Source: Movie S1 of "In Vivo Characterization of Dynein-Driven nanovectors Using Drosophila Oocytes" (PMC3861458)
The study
The authors inject 100 nm fluorescent polystyrene beads (fluospheres, FS) into living Drosophila oocytes and film them. They attach different peptides to the beads through a polyethylene glycol (PEG) spacer, to test whether peptides with binding motifs for the dynein light chain LC8 affect how beads behave in the cytoplasm.

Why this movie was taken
It is the control, with beads carrying PEG only (FS-PEG-OMe) and no peptide. The oocyte expresses nls-GFP (green), which the authors use to mark nuclei; the beads are shown in red, with some appearing yellow to white. Single panel. In the paper's figures posterior is to the right and dorsal to the top; this probably applies here but is not stated for the movies. No label in the frames identifies the oocyte nucleus. One image every 5 min, 20 frames; the printed clock (hh:mm) runs from 00:30 to 02:05, and the caption says filming starts about 30 min after injection. Scale bar 25 µm.

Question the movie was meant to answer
How are beads without a peptide distributed in the oocyte, and does their distribution change over time?

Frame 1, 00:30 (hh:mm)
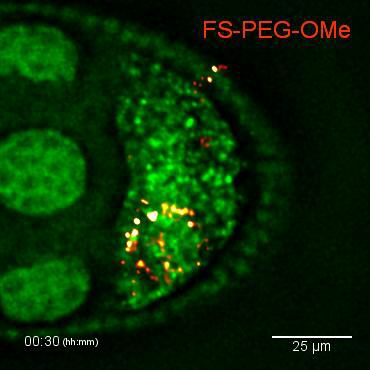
This is an egg chamber, probably around stage 9. Nurse cells, three of whose large nuclei have concentrated nls-GFP, normally supply the neighbouring oocyte with RNA, protein and organelles through ring canals. A follicular epithelium encloses the oocyte. The granular signal filling the oocyte is probably yolk, partly autofluorescent, plus GFP not held in a nucleus; I cannot identify the oocyte nucleus with confidence.

At this stage, other work shows that oocyte microtubules are densest along the anterior and lateral cortex, with plus ends biased weakly toward the posterior. Dynein carries cargo toward minus ends, kinesin-1 toward plus ends, and kinesin also drives slow streaming. PEG-only beads lack an LC8-binding motif, so they test what crowding, diffusion, streaming and nonspecific binding do alone.

Thirty minutes after injection, the beads are far from evenly mixed. Most lie in one lateral half of the oocyte (ventral, if the paper's orientation applies), scattered in a broken ring about 20–25 µm across that reaches near the nurse-cell border. Single 100 nm beads are below the resolution limit, so the large, bright spots are probably clusters. A few beads sit at the opposite margin, by the follicle cells, perhaps left along the needle track. One frame cannot separate injection placement from transport.

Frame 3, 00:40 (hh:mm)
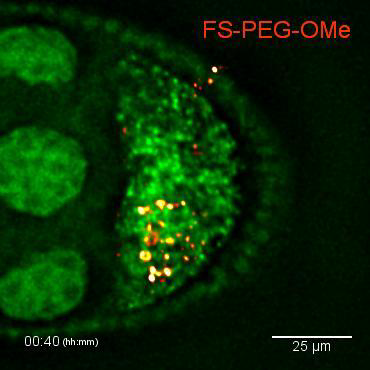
The oocyte cytoplasm is probably carrying the PEG-only beads around inside their own half without spreading them through the cell. The bright clusters that lined the nurse-cell border appear to have slid roughly 10 µm along it toward the nearer lateral cortex, while clusters on the cell-centre side shifted toward the nurse cells. The broken ring as a whole seems to have turned by about 20–25° in each five-minute step, becoming a patch with more clusters in its interior. Its edge toward the cell centre has barely moved. The yolk-like granules have also changed pattern, which fits slow, kinesin-dependent streaming of bulk cytoplasm. Micrometre-sized clusters should diffuse little in 10 minutes, but clusters may also enter or leave the optical section, and with steps as long as the spacing between clusters, matching individual ones is uncertain.

Several clusters form small rings, one about 3–4 µm across, so beads may be coating a yolk granule or vesicle by nonspecific adhesion. By contrast, the brightest cluster at the opposite margin has stayed in place. It probably sits in or against the follicular epithelium, outside the moving ooplasm.

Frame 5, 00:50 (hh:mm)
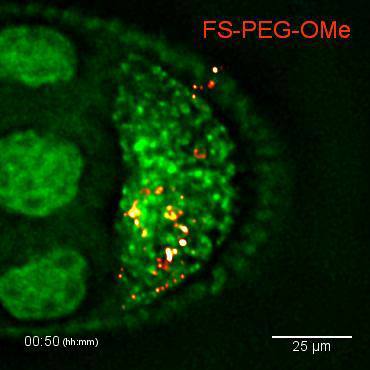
The oocyte keeps carrying the PEG-only beads around, and by now some of them lie along its lateral cortex. The bright lateral clusters have probably drawn into a strand and moved 5–8 µm away from the border and toward the cell centre, while clusters on the cell-centre side slid toward the nurse-cell border, where bright beads again lie. This fits a circulation in the same sense as before, though the pattern changed so much that matching is weak in this interval.

A row of small, dim clusters about 20 µm long lines the oocyte margin facing the follicle cells, where almost none were visible ten minutes earlier. Streaming may have carried them there, or they may have come into focus, since the middle nurse-cell nucleus changed outline too. Because these beads have no LC8-binding motif, a cortical position alone is not evidence for dynein transport.

The patch has extended perhaps 4–5 µm toward the cell centre, so spread remains slow. A dim ring in the opposite half has persisted while shifting only 1–2 µm. This supports beads coating a granule or vesicle, and suggests that local motion is uneven across the ooplasm. The bright cluster at the follicular margin remains fixed.

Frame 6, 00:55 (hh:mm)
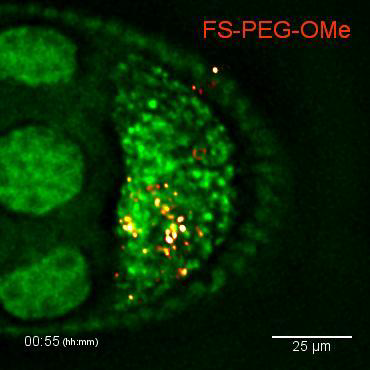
The ooplasm appears to be circulating locally, which would move PEG-only beads without dispersing them. If the brightest clusters are matched by shape and brightness, the group at the nurse-cell border shifted about 4 µm toward the nearer lateral cortex, while the bright interior group moved a similar distance the other way, toward the cell centre. Opposing motion within one patch argues against drift of the whole egg chamber and fits a slow eddy. The net speed, about 15 nm/s, is in the range reported for stage 9 streaming, although directed transport of individual clusters is not excluded.

The ring in the opposite half has hardly moved, so flow still seems uneven. Most of the dim row along the lateral cortex has gone, so I see no sign of stable cortical anchoring. However, clusters near the opposite follicular margin also faded, so a focal shift may explain both losses. The patch still occupies the same half of the oocyte.

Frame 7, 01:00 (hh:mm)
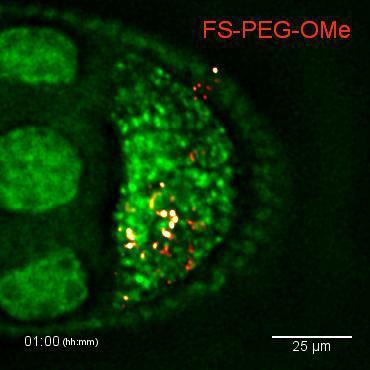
The ooplasm probably continues the same slow circulation. If the clusters are matched correctly, the group by the nurse-cell border moved another 3–5 µm toward the nearer lateral cortex and split in two, while the bright interior group shifted about 2 µm toward the cell centre and slightly toward the nurse cells. Persistence of these opposing directions over a second interval favours a local eddy over random jostling, though focal change still limits tracking.

PEG-only beads now also trace a smooth arc about 5 µm long beside the interior group, where separate spots lay before. They may be coating part of a large granule or vesicle, or lining up along a shear boundary in the flow. The ring in the opposite half has opened into fragments, so it either deformed or tilted through the optical section.

Dim clusters have returned near the opposite follicular margin, which supports focal change as the reason they faded earlier. The main patch has not advanced toward that half: circulation is rearranging beads faster than it disperses them.

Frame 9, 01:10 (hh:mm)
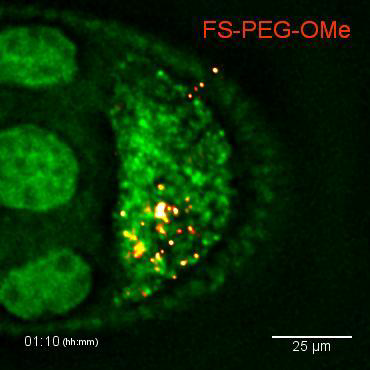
The oocyte's local circulation continued until 01:05 and then slowed. The patch of PEG-only beads turned about 20° in the first five minutes, in the same sense as before, but only about 6° in the next. Accordingly, the group by the nurse-cell border moved about 3–4 µm farther toward the nearer lateral cortex, then only about 1 µm. Yolk-like granules on that side moved the same way by nearly 2 µm up to 01:05 and then almost stopped, which supports bulk flow carrying the beads rather than transport of beads alone.

The interior group stopped advancing and drew into a compact mass about 5 µm long. Convergence could reflect flow or bead adhesion, but clusters overlapping in depth would look the same; a changed outline of the nurse-cell nucleus nearest this side again suggests some focal shift.

The arc broke into spots and vanished, so it was not a lasting coat in this plane. The opposite half's ring has almost disappeared too.

Beads at the opposite follicular margin now line up pointing into the oocyte, consistent with a needle track. The main patch still has not spread into that half.

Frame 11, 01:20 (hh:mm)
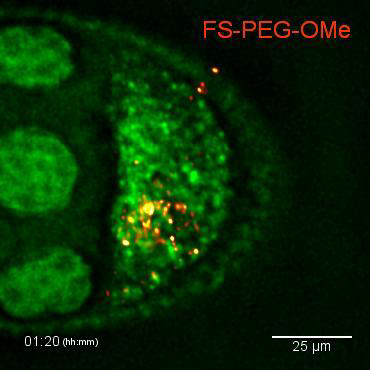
The interior PEG-only beads now move toward the nurse cells, turning off their earlier course toward the cell centre rather than reversing it. If matched correctly, the brightest group shifted 2–2.5 µm that way in each five-minute step. Yolk-like granules among the bead groups moved only about 0.3–1 µm per step, mostly toward the cell centre. Bulk flow in this plane therefore accounts for only part of the group's motion; a faster stream above or below, or hitchhiking on motor-driven organelles, could supply the rest. The patch as a whole now turns by less than 10° per step, so the earlier circulation has largely died down.

The group at the nurse-cell border loosened and broke up, and the two now merge into one looser patch with many small, dim clusters. The bright mass kept a core about 3–4 µm across but lost neighbours, so the gathering at 01:10 was probably partly chance or overlap in depth. The dark spot in the nurse-cell nucleus nearest the patch, probably its nucleolus, has disappeared, so a focal shift may account for some of the new dim clusters.

A small cluster stays beside a signal-poor body about 3–4 µm wide, perhaps lying against a vesicle. One isolated cluster appears beyond the patch near the nurse-cell border, but the main population remains in its original half.

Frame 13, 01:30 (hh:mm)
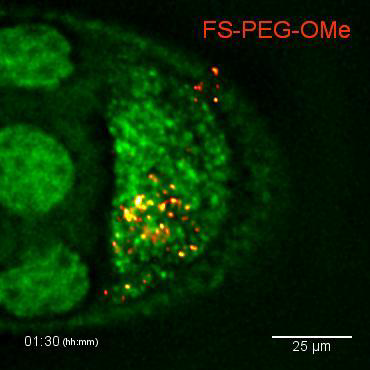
The interior PEG-only beads kept drifting toward the nurse cells, and bulk ooplasm explains only part of it. The brightest group moved about 1.5–2 µm in each five-minute step, partly across the cell toward its centre. Yolk-like granules around it moved the same way by about 0.5–0.7 µm per step, and the oocyte–nurse cell border shifted about 1 µm over the interval. The group therefore outran both its surroundings and the border, as beads riding a local stream or attached to moving organelles would. The neighbouring bright group shifted only about 1.5 µm, so the two now lie side by side near that border, while the bright cluster already there faded.

Deeper in the patch, two clusters brightened at 01:25 and dimmed again, while a diffuse group of beads became clearer; brief clumping or movement through the optical section could explain both. The cluster beside the signal-poor body moved with it, supporting attachment to a vesicle.

The isolated cluster beyond the patch disappeared within five minutes, so it was no sign of lasting spread. The patch's inner edge filled in slightly, but the main population still occupies its original half. More spots appeared at the opposite follicular margin, probably through focal change.

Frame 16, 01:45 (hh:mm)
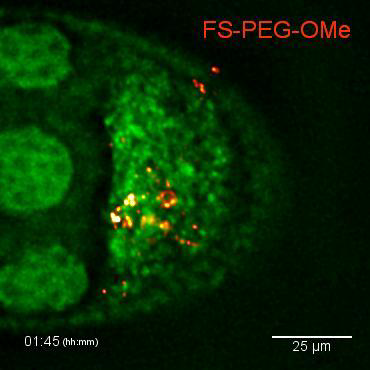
Two bright groups of PEG-only beads have now advanced to the nurse-cell side of the oocyte, although the population as a whole has not spread. The one nearer the border moved about 1.5–2 µm in each five-minute step, nearly 5 µm in all, and reached the oocyte margin; the other moved about 3.5 µm. The border shifted about 1 µm the same way, and yolk-like granules among the groups moved only about 1 µm toward it. Uniform bulk flow in this plane is therefore a poor explanation. Hitchhiking on motor-driven vesicles would fit, and beads need no LC8 motif for that, but a narrow or out-of-plane stream remains possible.

An incomplete arc became a ring about 5 µm across at 01:35 and has persisted since, around a signal-poor centre. This strengthens the case for nonspecific coating of a large vesicle or granule, whose identity is unknown.

Many small clusters have left the plane, especially laterally, so the apparent consolidation may be partly focal. A few dim spots near the border in the opposite half suggest, at most, slight spread.

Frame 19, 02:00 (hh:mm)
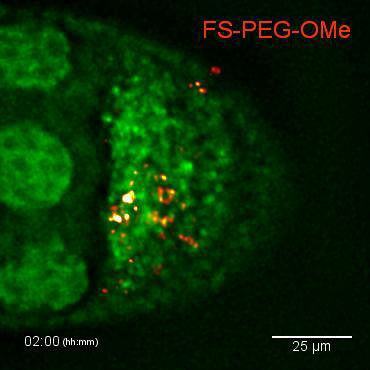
The ooplasm itself has now slowed, and the PEG-only beads with it. Both bright groups shifted only about 1 µm or less in 15 minutes. The stall is not special to the border: clusters deeper in the oocyte also keep their pattern from one frame to the next, and so do yolk-like granules in the opposite half, whereas earlier both rearranged strongly between frames. Weakening kinesin-driven streaming could explain this, as could declining health of the chamber or a focal plane moved into a quieter layer, since the posterior follicle cells have blurred. Trapping in an actin-rich cortex is therefore not needed, although it may add to the stall. The group farther from the border changed from separate spots to one compact mass by 01:55, through adhesion or overlap in depth.

The ring has now lasted 25 minutes. It moved about 1.5 µm, mostly toward the cell centre, and became more angular, which supports beads adhering to a deformable vesicle or granule rather than a chance alignment. A nearby row of beads also persists, shortening slightly, perhaps along another organelle surface.

Dim clusters reappeared laterally, so their earlier loss was probably partly focal. In the opposite half, the clearest spot near the border vanished by 01:50, weakening my hint of spread. The main population remains confined.

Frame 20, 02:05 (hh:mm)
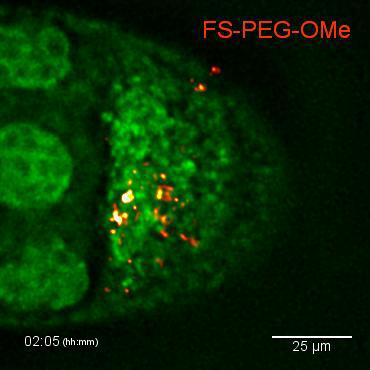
The ooplasm barely displaces the PEG-only beads in this last interval, and the yolk-like granules are almost as still. The core of each bright group stays close to its position near the nurse-cell border, although the one closer to the border changed shape as neighbouring spots joined it. The ring's signal-poor centre has largely filled in and one side has brightened. The vesicle or granule it probably coats may have rotated, deformed or collapsed, but the nurse-cell nuclei also changed internal pattern, so a focal shift could equally show its coated surface instead of its equator. The nearby row split into two pieces.

Over 95 minutes, the beads first circulated and then came nearly to rest. About 90% or more of the signal in the oocyte stayed in the half where it started, with no lasting enrichment along the lateral cortex or at the oocyte's far end. The patch as a whole did shift, by about 7 µm toward the cell centre and 4 µm toward the nurse cells, the latter no more than the border itself. Slow flow, crowding and nonspecific adhesion could account for most of this. Two bright groups did end near the nurse-cell border without an LC8 motif, so similar isolated clusters in a peptide-bead movie would not alone demonstrate dynein recruitment.

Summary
The PEG-only beads show how oocyte cytoplasm handles particles lacking an LC8-binding motif. In stage 9 oocytes, slow kinesin-dependent streaming moves bulk cytoplasm at about 14 nm/s on average (PMC4580948), while crowding and cytoskeleton resist diffusion. Here, beads began at 00:30 as a broken ring of clusters in one lateral half. Until about 01:05 the patch appears to have turned in one sense, by roughly 20° per five minutes, most clearly from 00:55 to 01:05; this corresponds to about 14 nm/s at its rim, as a slow local eddy would give. The turning then faded, and from 01:10 to 01:45 two bright groups approached the nurse-cell border, moving farther than the yolk-like granules around them or the border itself. Uniform flow explains that poorly; hitchhiking on motor-driven organelles or an out-of-plane stream could. From about 01:45 beads and yolk alike nearly stopped. Some beads formed rings, probably by adhering to large organelles. The cluster at the opposite follicular margin stayed put, apparently outside the moving ooplasm. Focal shifts limit tracking throughout.

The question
The movie answers the question partly. PEG-only beads are unevenly distributed, as clusters with at least about 90% of their signal in one half of the oocyte throughout. Their positions change strongly at first and little after 01:45 (compare 00:30, 01:10 and 02:05). The patch as a whole shifted about 7 µm toward the cell centre and 4 µm toward the nurse cells, the latter no more than the border did. Beads show no lasting enrichment along the lateral cortex or at the far end, though a transient lateral row appeared at 00:50. Two bright groups ended near the nurse-cell border (01:45–02:05), but no continuous border layer formed. By contrast, in the paper's Movie S2 beads carrying the DIC peptide line much of that border from 00:30 and gather beside the oocyte nucleus. In Movie S3, PEG-only beads in another oocyte occupy more of the cell, so the tight patch here is not a general property of such beads. One plane in one oocyte, filmed from 30 minutes after injection, cannot separate injection placement from early transport.

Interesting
1. Beads outlined a signal-poor body about 5 µm across from 01:35 to 02:00, and a smaller ring was visible at 00:30–00:55. PEG may not prevent adhesion to a vesicle or yolk granule. I am moderately confident of a coated body, not of its identity. Z-stacks with membrane, yolk and endosome markers would test this.

2. The ooplasm's motion ran down. Between successive frames, bead and yolk patterns changed strongly before 01:00 and little after 01:45, while nurse-cell nuclei and follicle cells stayed equally stable throughout. I am fairly confident of the slowing in this plane, but not of its cause: weaker streaming, declining health of the chamber, or a focal plane moved to a quieter layer. Fast volumetric imaging with flow mapping, in injected and uninjected chambers, would separate these.

3. The oocyte border shifted about 6 µm toward the nurse cells and the facing edge of the middle nurse-cell nucleus about 3 µm, while the nearest lateral nurse-cell nucleus and the cluster at the follicular margin hardly moved and the posterior follicular epithelium blurred. This could be oocyte growth, movement of the germline within its epithelium, or focal drift or tilt, which probably contributes. Z-stacks with a membrane marker would decide.

